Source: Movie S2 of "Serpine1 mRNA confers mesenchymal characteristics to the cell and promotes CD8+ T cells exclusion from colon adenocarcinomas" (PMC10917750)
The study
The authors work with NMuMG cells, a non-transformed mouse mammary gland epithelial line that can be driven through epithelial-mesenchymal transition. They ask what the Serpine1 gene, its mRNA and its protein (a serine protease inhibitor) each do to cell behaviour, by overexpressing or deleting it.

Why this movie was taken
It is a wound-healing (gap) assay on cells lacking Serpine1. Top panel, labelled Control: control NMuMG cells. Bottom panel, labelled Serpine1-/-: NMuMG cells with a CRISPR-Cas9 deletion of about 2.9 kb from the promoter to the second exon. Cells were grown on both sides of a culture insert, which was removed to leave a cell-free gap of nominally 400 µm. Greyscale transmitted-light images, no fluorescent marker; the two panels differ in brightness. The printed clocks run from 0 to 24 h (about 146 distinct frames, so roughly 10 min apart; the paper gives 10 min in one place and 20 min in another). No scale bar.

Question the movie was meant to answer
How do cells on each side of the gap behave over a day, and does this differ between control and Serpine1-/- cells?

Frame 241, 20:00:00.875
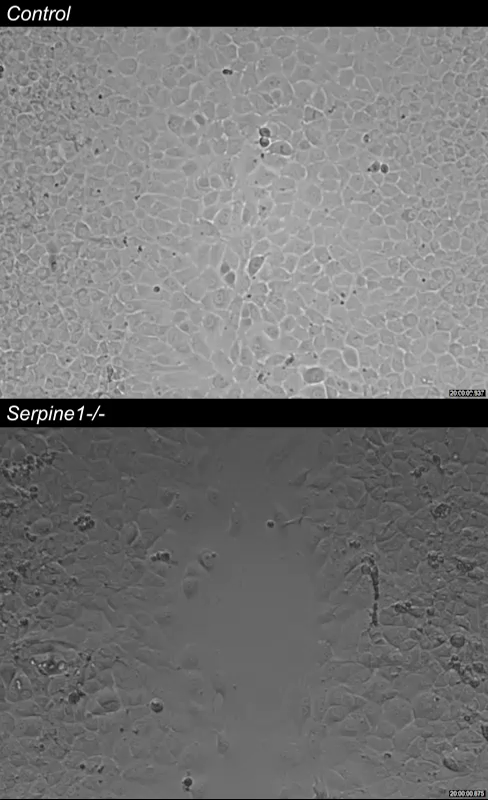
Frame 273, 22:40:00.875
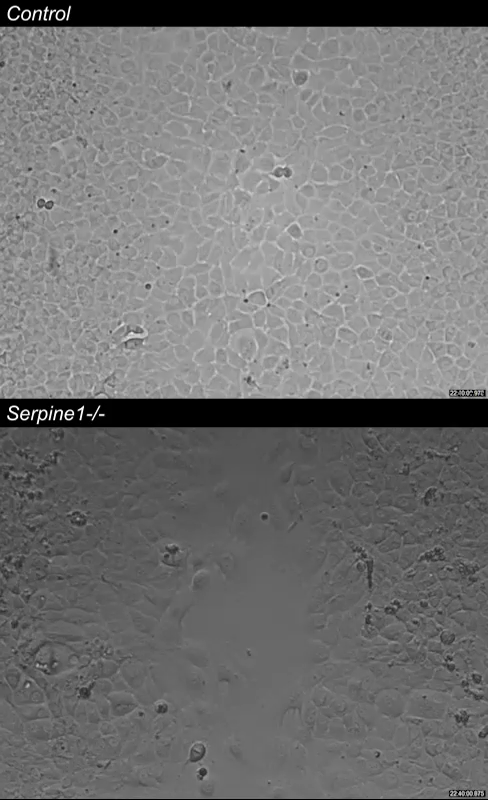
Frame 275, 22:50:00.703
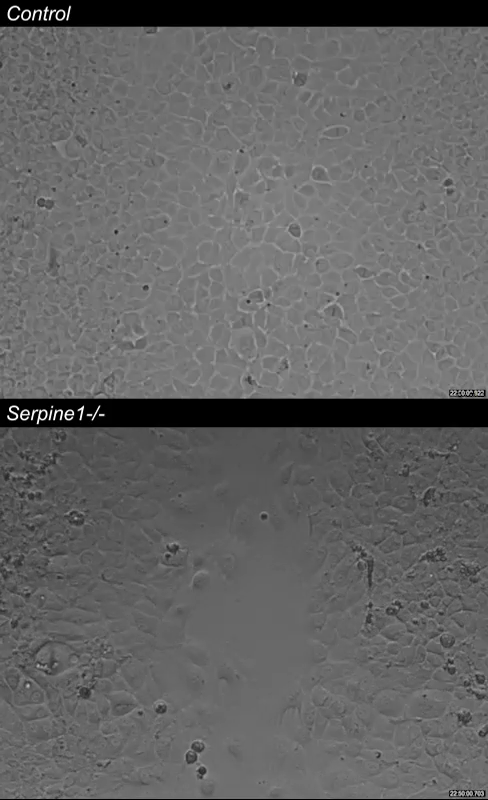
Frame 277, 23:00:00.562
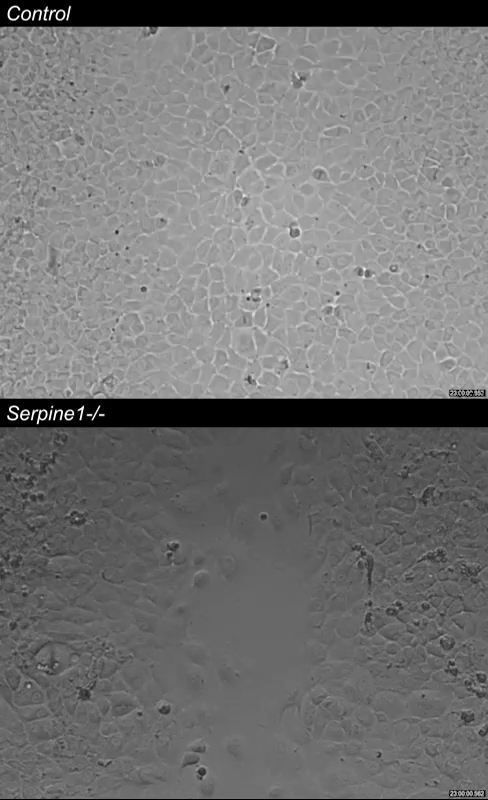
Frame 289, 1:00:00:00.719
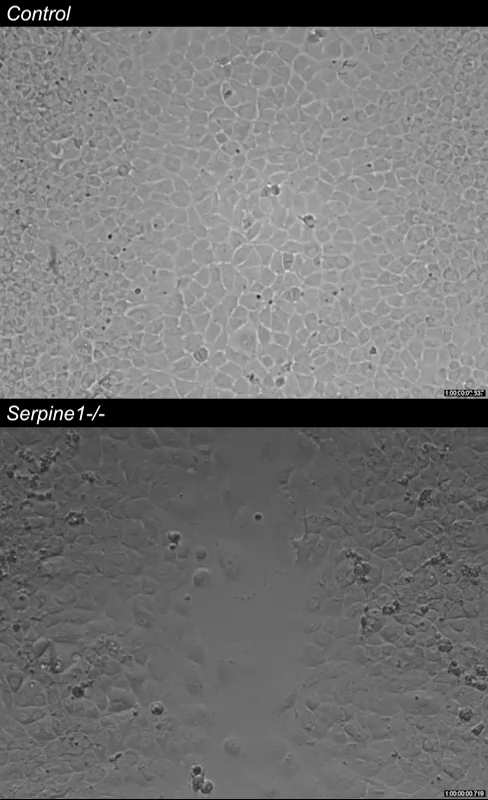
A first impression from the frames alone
The control left sheet may flow backward, away from the seam, after closure. Seen: a distinctive round dark particle on the left control sheet moves toward the gap from about 6 h to about 20 h, by roughly two cell diameters. It is nearly stationary until about 21:00, then drifts back by somewhat less than one cell diameter by 24:00. Small dark dots near the seam do not share this shift and move slightly the other way, and a granular clump at the lower left hardly moves, so simple stage drift is unlikely. Inference: once the free edge and its pulling cells are lost, stretched followers may recoil elastically, or divisions near the seam may push the older sheet back. The notes say only that net advance stops. A reversal would suggest the sheet stored tension, or that division pressure remodels it after closure. One particle could also be rolling on the cell surface.

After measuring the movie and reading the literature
After closing, part of the sheet flows backward
In one field of mouse mammary cells, after two sheets met and closed a gap, the left sheet slowly flowed back by about half a cell width over four hours; a similar reversal has been described for other colliding cell sheets.

No test of cause is possible on this movie: there is no force measurement, inhibitor or division block. What can be settled is whether the tissue moves back.

It does, in this field. The reader's particle rides 53 px toward the seam from about 6 to 20 h, rests until about 21 h and returns 18.5 px by 24 h, roughly one cell diameter. The sheet returns with it by a smaller amount: 4-10 px between x = 96 and 206, in 15 of 15 rows, unchanged by stricter matching or by subtracting motion at the field edges. Independently, 16 of 20 small dots in this band moved left, 3 right, while dots on the right side split 14 to 14. Simple stage drift or a rolling particle cannot produce that. The dark streak that looks like a fixed mark sits in the same place in four panels and is probably in the optics.

The reversal is gradual, not a snap. It starts near the meeting zone at about 17 h and reaches deeper tissue at 22 h. Meanwhile the right sheet keeps coming: -12.7 px from 17 to 20 h and -6.4 px from 20 to 23 h. Most seam tissue moves left too (8 of 11 dots), although the reader was right that a dot there goes the other way. From 22 to 24 h the seam extends and the left compacts. Seam density does not fall, suggesting added cells; yet rounded cells are fewer then than earlier. Pushing by the right sheet followed by seam expansion is my inference; elastic shortening of the left sheet remains possible.

Replication is limited. A sustained return appears in 2 of 4 closing panels: this Control, and RelControl, which retreats on both sides. Serpine1ATG* lacks it and Serpine1wt shows only a brief weak one. The four panels that stay open average toward the gap in every window tested, though individual rows can be negative. With one field per line, no genotype claim is safe.

The source paper reports closed area at fixed times only; its growth curves are nearly equal between lines. The phenomenon is already in print: Heinrich et al. saw colliding MDCK sheets reverse and diverge shortly after contact. What is left as new is the cell line and, in one field, a late flow toward more crowded tissue, which their density rule does not predict and which rests on rough density estimates.

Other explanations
Elastic recoil or contraction of stretched followers (about 0.25; may coexist). For: the left compacts and the seam extends at 22-24 h; RelControl retreats on both sides. Against: in S2 the reversal takes about 5 h to cross 150 px, and the right sheet keeps coming until about 22 h. Not excluded; would need blebbistatin.

Random rearrangement of a confluent sheet (about 0.15). For: 2 of 4 closing panels lack a sustained return, Serpine1wt changes sign between windows, one field each. Against: all rows agree in the two positive panels and the reversal spreads outward in order.

Particle alone rolling: rejected as sole cause, since 16 of 20 nearby-band dots and 6 of 6 patches move left; it may add one third to one half of the particle's shift.

Stage drift: rejected as sole cause, since the right side shows a median of 0 and edge subtraction changes little. A uniform offset of a few tenths of a pixel per hour after closure cannot be excluded.

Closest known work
PMC9276766 (Heinrich et al. 2022), opened, nearest. Same: homotypic epithelial sheets; 'cells around the tissue boundary symmetrically reversed their velocity shortly after collision; convergent motion became divergent'; unequal sheets give one-sided displacement; blebbistatin reduces that displacement. Different: MDCK, freely expanding millimetre-scale tissues; denser or wider sheets displace sparser or narrower ones. Left as new: the cell line (NMuMG), and in one field a mostly one-sided return whose late phase heads into more crowded tissue.

PMC13404738 (preprint, mouse epicardial gap closure), passages opened: growth-generated compression drives inward closing flow; the passages read do not describe a reversal after closure.

PMC5990758, abstract opening only: backward-propagating velocity waves during migration, not after closure.

PMC7757824, abstract opening only: simulated collision of monolayers of different cells.

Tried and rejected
Registration on the dark streak: rejected, it is shared by several panels. First dot tracking failed; redone with a forward/back check, 79 dots. My earlier statement that no seam dot moves the other way was too strong: one does, +9 px. S1 clock: illegible, so S1 is quoted per distinct frame, and the closure steps used for equal windows are rough. Left versus right density by texture size: no useful difference, 1.69-1.71 against 1.67-1.76 px at the field edges at 24 h, so no claim that the left sheet is denser than the right. 'Open panels never reverse' was too wide: their left sheets average toward the gap in every window tested, but individual rows are negative in up to 6 of 13 (S2 Serpine1-/-) and 10 of 15 (S3 Serpine1-/-, 24-48 steps, when motion is near zero). Searches for post-closure reversal gave only Heinrich et al. as a direct match.

